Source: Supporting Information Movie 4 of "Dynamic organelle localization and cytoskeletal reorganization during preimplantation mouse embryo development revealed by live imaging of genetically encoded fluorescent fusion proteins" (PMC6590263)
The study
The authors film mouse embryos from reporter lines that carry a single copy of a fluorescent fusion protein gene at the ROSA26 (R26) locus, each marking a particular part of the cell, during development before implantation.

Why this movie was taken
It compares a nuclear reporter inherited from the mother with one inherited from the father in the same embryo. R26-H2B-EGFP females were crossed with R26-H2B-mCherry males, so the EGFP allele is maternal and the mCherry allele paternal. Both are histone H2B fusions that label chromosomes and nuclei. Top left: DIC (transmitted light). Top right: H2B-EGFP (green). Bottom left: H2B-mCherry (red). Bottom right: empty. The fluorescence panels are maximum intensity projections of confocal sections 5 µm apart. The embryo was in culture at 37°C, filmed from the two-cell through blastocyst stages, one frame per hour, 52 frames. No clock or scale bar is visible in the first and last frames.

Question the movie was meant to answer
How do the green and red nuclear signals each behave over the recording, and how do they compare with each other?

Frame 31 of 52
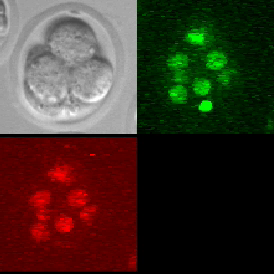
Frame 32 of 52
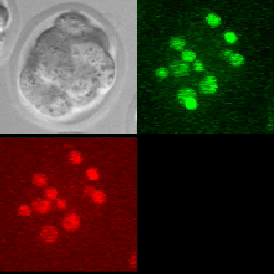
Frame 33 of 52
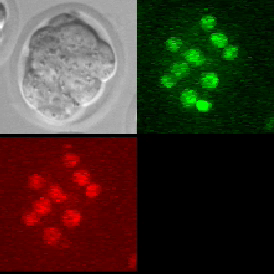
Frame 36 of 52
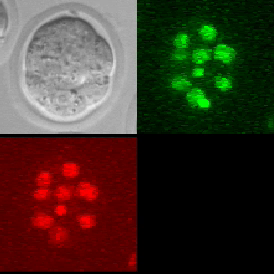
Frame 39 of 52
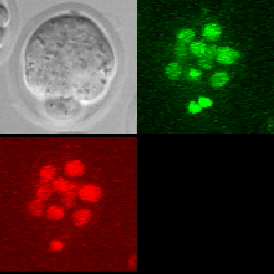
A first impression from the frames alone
The blastomere that divides latest is also the one poorest in paternal-allele H2B for its EGFP. Seen: most blastomeres make fourth-cleavage daughters by frame 32 and two more by about frame 36. This nucleus stays large until frames 38-39, so its cycle is many hours longer than its neighbours'. In frames 36-38 its H2B-mCherry is plainly weak, while its H2B-EGFP is comparable to that of neighbours. The lower nucleus nearest the polar body already looks mCherry-poor in some eight-cell frames (about 24-31), so the imbalance may precede the delay, though that link across the division is tentative. Known: both reporters sit at the same locus and H2B is retained on chromatin, so an imbalance should persist. Inference: late or weak embryonic genome output, a paternal-chromosome problem, or DNA damage could slow the cycle and lower paternal product together. Two other slow cells lacked the mismatch, so slowness alone does not cause it. This is one cell in one embryo.

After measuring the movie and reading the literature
One late-dividing embryo cell stays poor in red
In one mouse embryo, a single cell that divided about seven hours after the first of its sisters carried about a third less father-derived red nuclear protein, relative to mother-derived green, than its brightness predicts, and a nucleus followed after its division stayed low; the cause, and any link between low red and late division, are untested.

Two tests that the claim needs failed or could not be run. The cell could not be independently linked across an embryo shift between frames 31 and 32: rigid fits were poor, and the best ones favoured a neighbour. True depth, chromosome content and repeat embryos are unavailable. This is one cell in one embryo.

Maternal H2B-EGFP is already abundant at the two-cell stage, while paternal H2B-mCherry has to accumulate. The red-to-green ratio therefore normally rises. The reader claimed that the last eight-cell blastomere to divide is poor in red for its green.

In frames 32-38 that is what the pixels show. The nucleus beside the polar body stays large until frame 38 and is mitotic in frame 39, about 18 h after the previous division; the first dividers took about 11 h. With polar-body pixels removed, its ratio is lowest in 7 of 7 frames, and 22 of 22 measurements of nuclei of similar green brightness have more red. It is about two-thirds of the brightness-corrected expectation. One nucleus followed after the division is lowest in 7 of 7 frames (40-46) and below 76 of 76 measurements. The mitotic frame itself is indecisive because both channels saturate.

The earlier history is conditional. If the lower-left nucleus is the same cell, its deficit was small in frames 22-25, 8% below expectation, and grew to 17% in 26-31, equalled by another nucleus. I no longer claim a clear starting point.

The cause is untested. A purely paternal fault predicts continuing gain of green. No such gain is seen in frames 32-38, and none before if the link holds (x1.00, against x1.24 in neighbour LM). I therefore favour low accumulation of both reporters, masked in green by the maternal store, at about 40%. Against this, one other nucleus also gained no green while its red rose, and the low ratio did not recover after division. A paternal-specific fault stays at about 20%, depth optics at about 25%.

Low ratio is not shown to go with late division. One cell fits. Two do not: LM divided late with an ordinary ratio, and the top nucleus was equally low in frames 28-30 but among the first to divide.

The source text and its four main figures do not report this. Supporting Figure S7b plots separate blastomeres of one such embryo but could not be opened. Allelic imbalance between sister blastomeres is known from RNA (PMC3121735). What may be new is only its appearance as protein, over time, in one late-dividing cell. Tracking in the z-stacks, more embryos and the reciprocal cross would decide.

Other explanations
1. Paternal-allele-specific shortfall (silencing, stochastic imbalance, loss of paternal chromosome 6 carrying Rosa26), about 20%. For: the low ratio outlasts mitosis. Against: green does not rise, though the maternal copy should keep adding to it. No lagging chromosome or micronucleus was noticed in frames 19-22 or 38-41, but hourly frames cannot exclude one.
2. Depth or chromatic optics, about 25%. For: deep nuclei have high ratios (1.0-1.3), so a shallow nucleus low in both reporters would read low; z is not in the file. Against: all 22 EGFP-matched measurements in frames 32-38 are redder. At frame 47 green falls 166 to 99 and red 102 to 68 while the ratio stays 0.6-0.7, against 3 of 3 EGFP-matched at 1.0-1.25; but identity across frame 47 is itself inferred.
3. Polar-body spill as sole cause, under 5%: masking changes little; ratio is low in frames 42-46 with the polar body elsewhere.
4. Slowness alone, about 10%: LM divided about 4 h late with ordinary ratio (0.75-0.89).
The rest is unassigned.
Does low ratio go with delay? 1 case for, 2 against: LM late but not low; TOP as low as LL in frames 28-30 (0.61 against 0.60) yet among the first to divide.

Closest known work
Nearest: PMC3121735 (opened in passages). Single-blastomere RNA-seq: allelic ratio differs between blastomeres of one embryo at about 6% of informative loci (two-cell) and 10-12% (four- and eight-cell). Same: allelic imbalance between sister blastomeres. Differs: RNA snapshot, no lineage or cycle length. Left as new: only a protein-level imbalance seen over time in one late-dividing mouse cell.
PMC4820631 (opened in passages): reversine-treated mouse clones have more slow-outlier blastomeres (13.5%) at later cleavages. Differs: induced aneuploidy, no allelic reporter.
PMC6972754 (opened in part): H2B-mCherry imaging of segregation errors and micronuclei. Differs: injected mRNA, no allelic readout.
PMC9528162 (abstract only): parental genomes segregating to different bovine blastomeres. PMC7978379 (abstract only): transcriptional bursts explain monoallelic expression.

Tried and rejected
Independent link across frames 31-32 by rigid fit: came out against LL, so the earlier history is now conditional. Polar-body masking: no material change. EGFP matching and regression: still the outlier, but neither replaces true depth. Radius 4, 5, 6: same in frames 32-46 apart from one tie in frame 34, where another nucleus had 0.64 against 0.65. Mitotic figure at frame 39: weak and indecisive, unsaturated ratio 0.65 against 0.71 and 0.76 in two other eight-cell mitoses, and z only -1.0 in the frame 39 regression. First regression counted the polar body among other nuclei in early frames; redone in a check. Withdrawn: the earlier statements that the ratio was plainly ordinary at the start and that the stall began near frame 26.

